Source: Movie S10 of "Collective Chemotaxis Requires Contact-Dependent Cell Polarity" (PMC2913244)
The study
The authors dissect cranial neural crest from Xenopus embryos, culture it on fibronectin as explants or dissociated cells, and study how contacts between cells and the chemokine Sdf1 influence migration. N-cadherin is an adhesion molecule these cells express.

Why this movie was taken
It applies two classic tests of what migrating cells do on meeting. There are four panels. Top row, invasion assay: a red and a green explant placed side by side, one picture every 5 min. Bottom row, collision assay: single cells or small groups, one picture every 3 min. Left column: controls. Right column: with the N-cadherin blocking antibody NCD2; only the green cells were pre-treated. Red and green tell the two cell populations apart (the exact labels are not stated for this movie); yellow is where the two signals coincide. The blue dot and line appear to mark one tracked green cell and its path. No scale is stated, and some frames may be repeated.

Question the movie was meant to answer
How do neural crest explants and individual cells behave when they meet others, and does blocking N-cadherin make any difference?

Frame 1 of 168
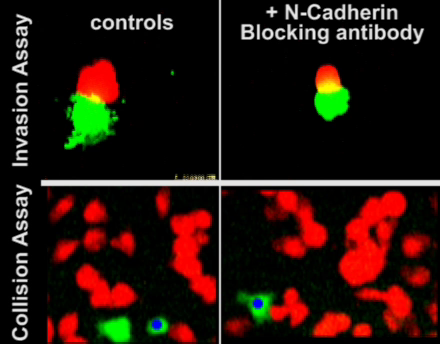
Cranial neural crest cells are mesenchymal migrants that crawl on fibronectin using actin-rich protrusions while repeatedly touching one another. In other work, such contacts trigger contact inhibition of locomotion: N-cadherin engages between the two cells, matrix adhesions near the contact are dismantled (PMC5988567), protrusions collapse there through local changes in Rac and Rho activity, and the cells repolarise and leave (PMC4552721). If that holds here, two abutting explants should spread outward rather than into each other, and colliding cells should separate. NCD2, given only to the tracked cell's population, tests whether N-cadherin supplies this signal.

At the start, each pair of explants already touches, but the two pairs do not start equal: overlap covers only about a tenth of the untreated explant in the control, and about half of the smaller untreated explant in the NCD2 pair. That could be early invasion, tissue stacked at plating, or blur, so only later change can count. In the control pair, one explant has a ragged outer edge with a few outlying cells or fragments, so it is probably already attaching and dispersing, while its partner remains compact. Both explants in the NCD2 pair are smooth-edged, perhaps less advanced in spreading.

Among the dispersed cells, the control tracked cell is rounded and lies close to its neighbours. The NCD2-treated cell abuts a small untreated cluster and extends a protrusion away from it, so polarity at contact is not visibly lost yet.

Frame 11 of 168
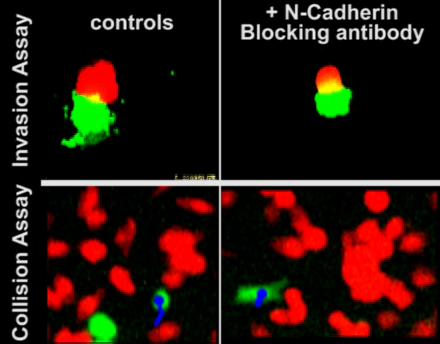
The dispersed cells are already crawling and exchanging partners, while the explants barely change. In the control, the tracked cell travels steadily away from its first neighbour and reaches the edge of an untreated cluster, staying compact. This looks like the approach to a collision rather than its outcome; any contact inhibition should show next as retraction and a turn. Nearby, a row of three touching untreated cells breaks up into separate cells, as contact inhibition would predict, though random motility could do the same.

The NCD2-treated cell moves only slightly. It elongates and now has protrusions at both ends, one reaching back beside the small cluster it had abutted. This qualifies the earlier impression of polarity away from contact: the cell may be failing to suppress protrusion near neighbours, but bipolar searching is equally possible.

The treated explant becomes broader and more lobed, probably through early attachment or spreading. Overlap stays at both interfaces, so neither pair shows clear invasion.

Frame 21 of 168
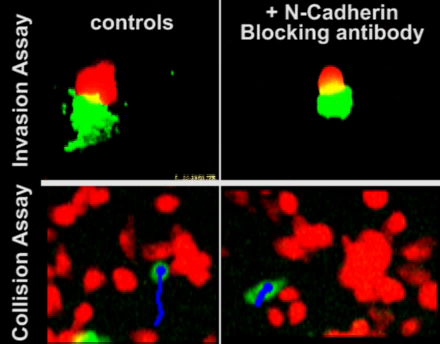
The control tracked cell has now collided without the expected turn. It meets the untreated cluster, then keeps crawling along its flank in the same direction, only slightly slower, and ends beside a flattened cell extending from that cluster. Any contact inhibition may need longer or a more head-on contact; a glancing touch, or weak polarity in this still rounded cell, could also explain the unchanged path.

The NCD2-treated cell draws in its rear and shortens, shifting its body toward the end that reaches past its neighbours. The small untreated group loosens into three cells, one of them now against the treated cell. Protrusion persists near that contact, consistent with weakened contact inhibition but too brief to establish it.

The control explant's far side opens into a porous fringe, so its cells are probably dispersing away from the partner. The treated explant's lobes have smoothed, weakening my earlier reading of spreading. Neither interface shows invasion.

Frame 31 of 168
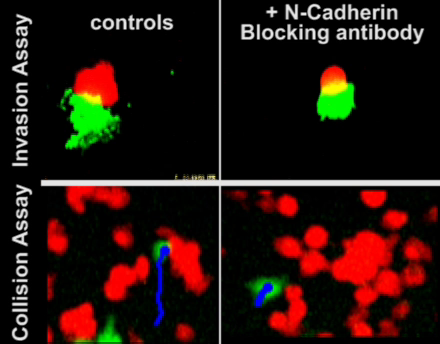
The control tracked cell still has not been repelled by contact. It first slows while wedged between the untreated cluster and the flattened cell that had extended from it, and pushes a protrusion forward through the gap. That neighbour detaches from the cluster and slips past. The tracked cell then speeds up again and veers toward the cluster, pressing against its edge with slight signal overlap. The neighbour's departure could be contact inhibition, but it joins two other untreated cells, so cells are regrouping as well as separating.

The NCD2-treated cell's body stays in place as its outline broadens into several short protrusions, one pointing toward the nearest untreated cell. It is active without net polarity, which weakens my reading of a directional shift. Its neighbours rearrange into a chain.

At the treated explant's free edge, small spikes appear, probably the first protrusions or emerging cells. The control fringe loosens further, with cells strung along its flank. Neither interface shows clear invasion.

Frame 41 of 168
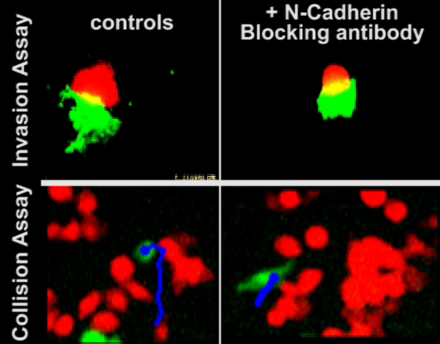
The control tracked cell now does what contact inhibition predicts. After pressing into the untreated cluster, it turns sharply and crawls away. It first stretches, with its body moving off while a thin end, still slightly overlapping the cluster, stays attached. That end then releases, a gap opens, and the cell rounds up. This order suggests that protrusion stopped at the contact and traction shifted to the opposite side before the junction broke. The earlier contacts along the flank may have been too glancing to trigger it. N-cadherin probably supplies the signal, though one control collision cannot show that.

The NCD2-treated cell becomes a spindle and creeps toward its untreated neighbours, its leading tip running along a newly arrived cell. It shows no retraction or turn, which strengthens the case for weakened contact inhibition, but the contact is oblique.

The treated explant's flank edges up beside its partner, possibly early advance or just spreading. The control fringe draws into strands, while its interface stays sharp.

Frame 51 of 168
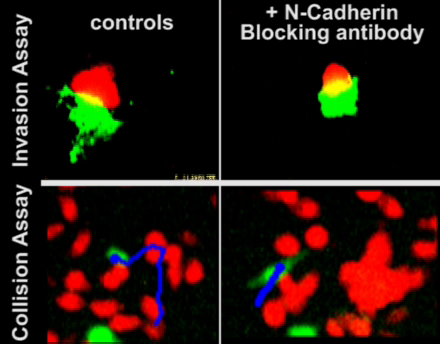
The control cell meets a second neighbour and is deflected again. Leaving the cluster, it runs into a single rounded untreated cell, flattens against it with slight signal overlap, then changes heading and slides past, still touching at its rear. That is a partial contact-inhibition response: probably protrusion is suppressed at the contact and resumes on the free side. The cluster it left also splits into separate cells, and untreated cells across the field spread apart, so mutual repulsion, rather than one cell's wandering, fits better.

The NCD2-treated cell instead keeps its spindle shape and creeps forward, its tip threading between untreated cells above and below while its flank stays against them. Repulsion still appears weak, though slow motility or crowding could contribute.

The treated explant's flank creeps further alongside its partner, and the overlap band thickens slightly and extends up that side: a first hint of invasion, though overlying tissue could look the same. The control explant sends a strand of cells outward, away from a still-sharp interface.

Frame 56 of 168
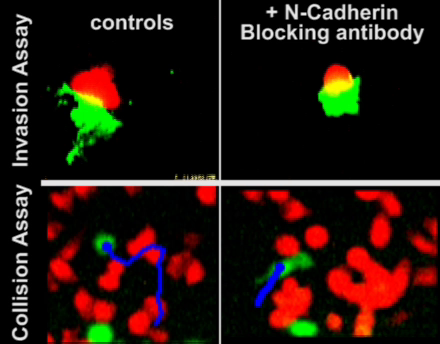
The control cell completes its second separation. Its rear contact releases, a clear gap opens, and it rounds up while continuing on the heading it took after the deflection. Contact inhibition would work this way: protrusion stops at the junction and traction on the free side pulls the cell off. The neighbour it left now has two lobes joined by a narrow waist, so my "single rounded cell" may have been two touching cells, or one that is dividing.

The NCD2-treated cell does not back away. Its tracked point stays put while its front swells into a broad lobe between its neighbours and its rear thins. It is therefore still protruding through crowded space, although the group along its lower flank has compacted and that contact looks looser. The nearby large untreated cluster opens a hole and sheds a cell, so dispersal continues among untreated cells here too.

The control explant's outer strand advances slightly. Overlap in the treated pair barely changes, leaving invasion unproven.

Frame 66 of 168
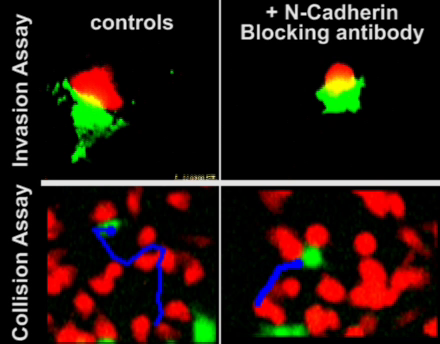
The control cell meets a third neighbour and turns again. It crawls up to an untreated cell, spreads along its underside, and its track then reverses sideways. This fits contact inhibition redirecting traction, but the two cells still touch, so it is a change of heading without separation so far.

The NCD2-treated cell moves its body into the front lobe it had pushed between neighbours, with its leading end briefly forked, then draws in most of its protrusion and becomes a compact ball against two untreated cells. This tempers my case for weak repulsion: collapse at contact could be contact inhibition. However, the cell shrinks back nearly all round rather than repolarising away, and one faint wisp still points into the gap ahead, so a pause in traction is also possible; rounding for division cannot be excluded. The untreated group behind it breaks into separate cells, which may also have freed its rear.

The treated explant's free edge draws into pointed lobes, probably early protrusive spreading. Its overlap with the partner grows only a little, but a dim bulge of untreated signal begins to show on the treated side, perhaps the first untreated cells crossing. The control interface holds, so invasion remains unproven.

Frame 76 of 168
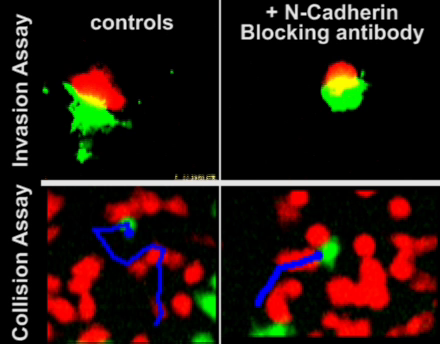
The NCD2-treated cell resumes crawling without turning back. From its compact state it first extends a thin protrusion into the gap ahead. Its body then squeezes past the rounded untreated cell and elongates against its far side, still on roughly the same heading. My suggestions of lasting collapse or division now look unlikely. It probably paused until it regained traction, and contact has not reversed it, consistent with weakened contact inhibition.

The control cell slides along its neighbour's underside until a second untreated cell blocks its path. It then turns away from both as they join a chain. This fits contact inhibition redirecting protrusion to free space, but the cell still touches the chain, so it has not separated.

In the control explant, the outer strand thins and leaves an almost detached group, so dispersal remains outward. The treated explant withdraws its free-edge lobes, weakening my reading of spreading. In that pair the untreated explant now pushes a distinct tongue of signal into treated territory, and overlap deepens. Mixing, if it is that, therefore runs in both directions. This makes sense if N-cadherin must engage on both sides of a contact: untreated cells would also miss the stop signal where they touch blocked cells. Treated cells wrapping over or under a lobe of the untreated explant could look the same.

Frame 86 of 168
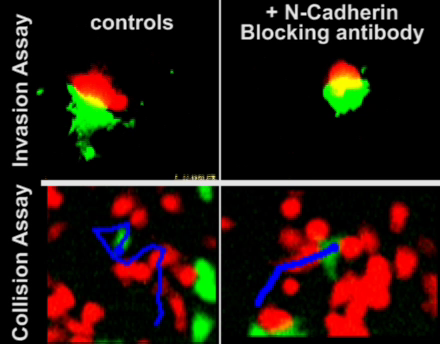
The control cell completes its third separation. It stretches away from the chain, frees its rear and becomes a spindle heading into open space, while the chain itself breaks into a pair and a single cell. Release on both sides of the contact fits mutual contact inhibition, with traction rebuilt away from the junction. Its new heading takes it toward a row of untreated cells, probably setting up another collision.

The NCD2-treated cell keeps its course and ends wedged between the neighbours behind it and an untreated cell ahead, which has itself moved closer. It flattens against this cell and extends a second process sideways toward the large cluster. Protrusion near several contacts suggests weakened inhibition, but this head-on contact is too recent to judge.

The control explant's outer group swings back while still tethered, so I overstated its near-detachment. The treated explant sheds a small fragment beside its partner, but overlap grows only slightly; invasion remains unproven.

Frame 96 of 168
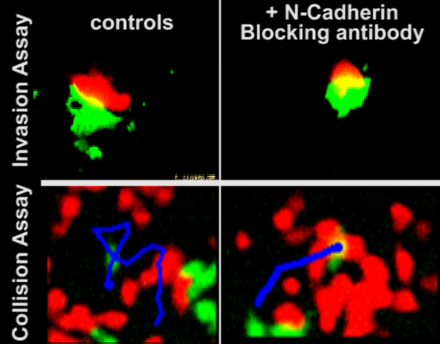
The NCD2-treated cell holds its head-on contact instead of backing off. Its tracked point hardly moves while it is squeezed between untreated cells on both sides, and signal overlap spreads over most of its body, so it is probably lying partly over or under them. This strengthens the case for weakened contact inhibition, but crowding could also trap it. Overlap is not unique to blocked cells either: at the edge of the control field, untracked labelled cells press against an untreated group and overlap it more and more. The treated cell's sideways process first reaches a cell of the large cluster, then shortens as a gap opens between them. Some local retraction on contact may therefore remain, unless the cluster cell itself pulled away.

The control cell keeps the heading it took after its third separation, stretching through free space as a thin spindle, so repolarisation outlasts the contact. Its marker runs about half a cell ahead of the visible body, so the track overstates its advance. The pair it left draws apart until only a dim link joins the two cells.

In the control explant, the outer group now breaks its tether, and a hole opens behind the still-sharp interface as cells pull apart. The treated explant's overlap barely changes.

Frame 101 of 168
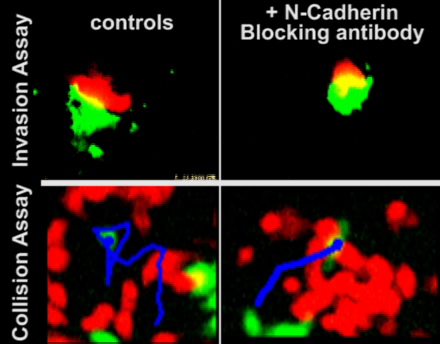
The control cell reverses, mainly by withdrawing its front. Its leading end draws back by about one cell diameter while its former rear extends only about half as far the other way, and the cell rounds up. The marker had run ahead of the visible body, so the track exaggerates the jump back. At the last view before the turn, a gap still separated the cell from the untreated row ahead, so the collision I expected is not seen. A brief or thin-protrusion contact could have been missed between pictures; a spontaneous polarity flip is equally possible. I therefore would not count this as contact inhibition. That row has meanwhile broken up and regrouped. The untracked control cells at the field's edge overlap their untreated neighbours still further, so control contacts do not always repel promptly.

The NCD2-treated cell still does not leave its contacts. Its tracked point stays put while it stretches along the junction between its neighbours, with one process reaching free space and the other pointing into the gap beside the cluster. Overlap shrinks to a narrow flank, so my reading that it lay largely over or under its neighbours was probably too strong. The cluster also closes in around it, making trapping more plausible.

The control explant's hole narrows, and the treated explant draws in its pointed free edge. Neither interface advances clearly.

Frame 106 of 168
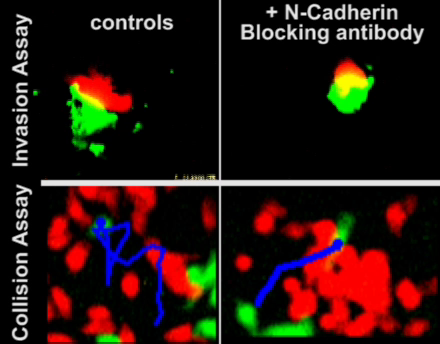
The control cell keeps to its reversed heading, so its new polarity has lasted beyond the turn. It goes from rounded to broader and fainter, probably flattening to rebuild protrusions, and moves up toward untreated cells that are themselves coming apart: the cluster ahead separates into individual cells, and one cell leaves the column beside it. Spacing out across the field fits mutual contact inhibition, but no new collision by the tracked cell can be read yet.

The NCD2-treated cell shifts its mass toward free space. Its outer process swells into a broad lobe while the process in the gap beside the cluster largely withdraws, leaving a small patch of overlap. My trapping reading therefore weakens: it can protrude out from between its neighbours. This could be onward passage or residual contact inhibition, since its tracked point has not moved and its flank still touches them.

The control explant's flank grows more porous and an outlying group drifts outward, its interface still sharp. The treated pair's overlap barely deepens.

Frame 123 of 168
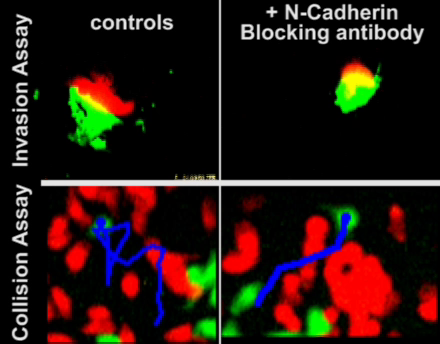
The NCD2-treated cell leaves its contacts by passing out the far side. Its body first follows the lobe it had pushed into free space, while the process left in the gap beside the cluster withdraws. It then lingers with its rear near both neighbours, and finally clears them and rounds up, with a faint wisp of protrusion on one side. Trapping is therefore ruled out as a lasting explanation. The cell bends its heading toward open space but does not reverse, so it has threaded between untreated cells. That fits weakened contact inhibition, though the turn and release may reflect some remaining repulsion. The cluster behind it separates from the adjacent column and compacts around a small hole.

The control collision field is identical throughout, probably a held image, so it adds no evidence.

The control explant's outlying group rejoins its fringe, so dispersal is partly reversible; its interface stays sharp. The treated explant extends a thin spike beside its partner, and overlap broadens slightly, suggestive but still not proof of invasion.

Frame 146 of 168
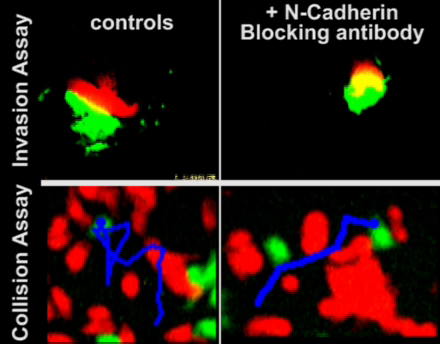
The NCD2-treated cell crawls back into contact instead of dispersing. It first rebuilds protrusions from its rounded state, then turns sideways and settles on the large cluster's edge with slight signal overlap. It stays there while extending a protrusion along the free side, then slides past the cluster's shoulder and compacts between it and an untreated cell beyond. This weakens my suggestion that its last release reflected remaining repulsion, and fits poor contact inhibition, although the cluster also spreads toward it. A second treated cell threads between untreated neighbours without reversing, so the tracked cell is not alone.

The cluster opens a cavity, closes it and sends out a chain.

In the control explant, the holes close, but an outer group separates, away from a narrow, straight interface. In the treated pair, overlap grows only a little in this interval, but it already takes in about three quarters of the untreated explant and includes the tongue of untreated signal deep in treated territory. The whole pair also travels sideways past a faint speck that stays fixed, so this is probably migration rather than stage drift. Slow accumulation over the movie favours intermixing, though stacking remains possible. The control collision field is still held.

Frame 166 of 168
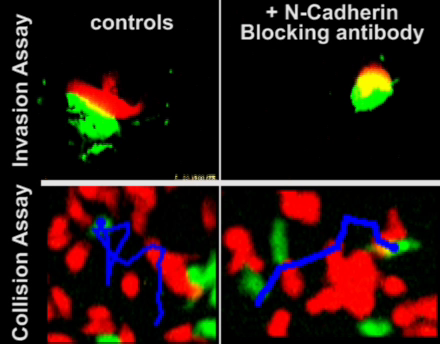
The NCD2-treated cell again passes between neighbours instead of turning back. It first presses down onto the cluster's shoulder, then sends a long protrusion ahead beneath the untreated cell beyond. Its body follows while a thin, overlapping rear stays on the cluster. That rear then releases, and overlap shifts to the untreated cell above it, which extends down onto it. Protrusion forward along two contacts fits weakened contact inhibition. In other work, neural crest cells given an N-cadherin blocking antibody keep their matrix adhesions at a contact instead of dismantling them (PMC5988567), which would let traction continue there; nothing in this movie reports adhesions. The rear's release looks like ordinary crawling rather than repulsion. Cells also detach from the untreated cluster, so dispersal continues.

In the treated pair, overlap edges up to about four fifths of the untreated explant, leaving only a thin cap, while the treated margin beyond the untreated tongue has shrunk to a narrow rim. Both populations have probably moved into or over each other, though stacking cannot be excluded. The control interface remains narrow and straight as cells extend outward. This contrast supports N-cadherin restraining invasion, with one pair per condition and unequal starting overlap. The control collision field is still held.

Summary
Neural crest cells crawl on fibronectin, touch neighbours and separate, probably because contact suppresses protrusion locally and shifts traction to the free side. At the stated intervals, with repeated pictures removed, the collision fields cover about 63 min (control, to frame 106) and 99 min (NCD2), and the explants about 170 min.

The control tracked cell passed its first contacts without turning (frames 11-31), left a cluster sharply by frame 41, and was deflected and separated again by frames 56 and 86. By frame 101 it reversed, mainly by withdrawing its front, without a visible collision. After frame 106 this field was held.

The NCD2-treated cell elongated along its neighbours (frame 41), squeezed past them (frame 76), lingered between contacts (frames 86-106), emerged on the far side (frame 123), then re-entered contact and passed more cells (frames 146-166).

The control explants kept a narrow interface that lengthened from about 30 to 54 pixels, while one of them shed cells outward. The treated pair stayed compact. Its overlap grew throughout, from about half to about four fifths of the untreated explant, with some 60% of the gain made by frame 76 and about three quarters by frame 123.

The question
Partly. The tracked control cell turns away and separates after three encounters (frames 41, 56, 86), and the control explants stay unmixed: overlap rises only from about a tenth to a fifth of the untreated explant, largely because the interface gets longer. With N-cadherin blocked, the tracked cell tends to pass between neighbours (frames 76, 123, 166), and overlap more than doubles (frames 1-166). Both assays therefore suggest that N-cadherin supports contact inhibition and limits invasion. Other work agrees: blocking N-cadherin leaves matrix adhesions in place at contacts (PMC5988567), and neural crest explants with intact contact inhibition overlap little (PMC4552721).

The evidence is not decisive. There is one explant pair and essentially one tracked cell per condition. The treated pair was smaller and already overlapped far more at frame 1. Early control contacts caused no turn, and untracked control cells at the field's edge stayed in overlapping contact from frame 86 to 106, about 12 min. The treated cell sometimes withdrew processes. Overlap may be stacking, and no control antibody is shown here.

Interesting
1. The control interface lengthens and stays straight while the untreated explant flattens along it, its aspect ratio rising from about 1 to 2.3 (frames 1-166). The explants do not move apart; their centres come closer. Mutual repulsion or tension along the boundary could do this, and straight boundaries accompany contact inhibition in other neural crest explants (PMC4552721). The cause here is a guess. Cutting the interface with a laser and measuring recoil would test for tension.

2. In the treated pair, untreated signal also pushes a tongue into the treated explant, distinct by frame 76, until only a thin treated rim lies beyond it. Untreated cells may lose the stop signal too, because their N-cadherin finds no working partner. Treated cells wrapping a fixed lobe could look the same. Confocal sections and nuclear labels would distinguish these.

3. The treated pair stays compact and travels sideways together, shedding only small pieces (frames 1-166). From frame 128 it moves past a speck that stays still, so this is probably not stage drift. The motion runs along the interface rather than toward the untreated side, which does not look like a simple chase. Low outward drive could keep the pair compact; starting size or weak attachment remain possible. In the paper's Movie S8 an NCD2-treated explant near Sdf1 does attach and spread, mostly as a coherent sheet. Size-matched pairs would help.

4. Untreated cells repeatedly regroup after separating; the largest group around the NCD2-treated cell more than doubles in area between frames 76 and 101, then shrinks. Attraction may balance repulsion, since neural crest cells attract one another through complement C3a (PMC3272547). Crowding could also cause it. Tracking cells at low density, with and without C3a receptor block, would distinguish these.

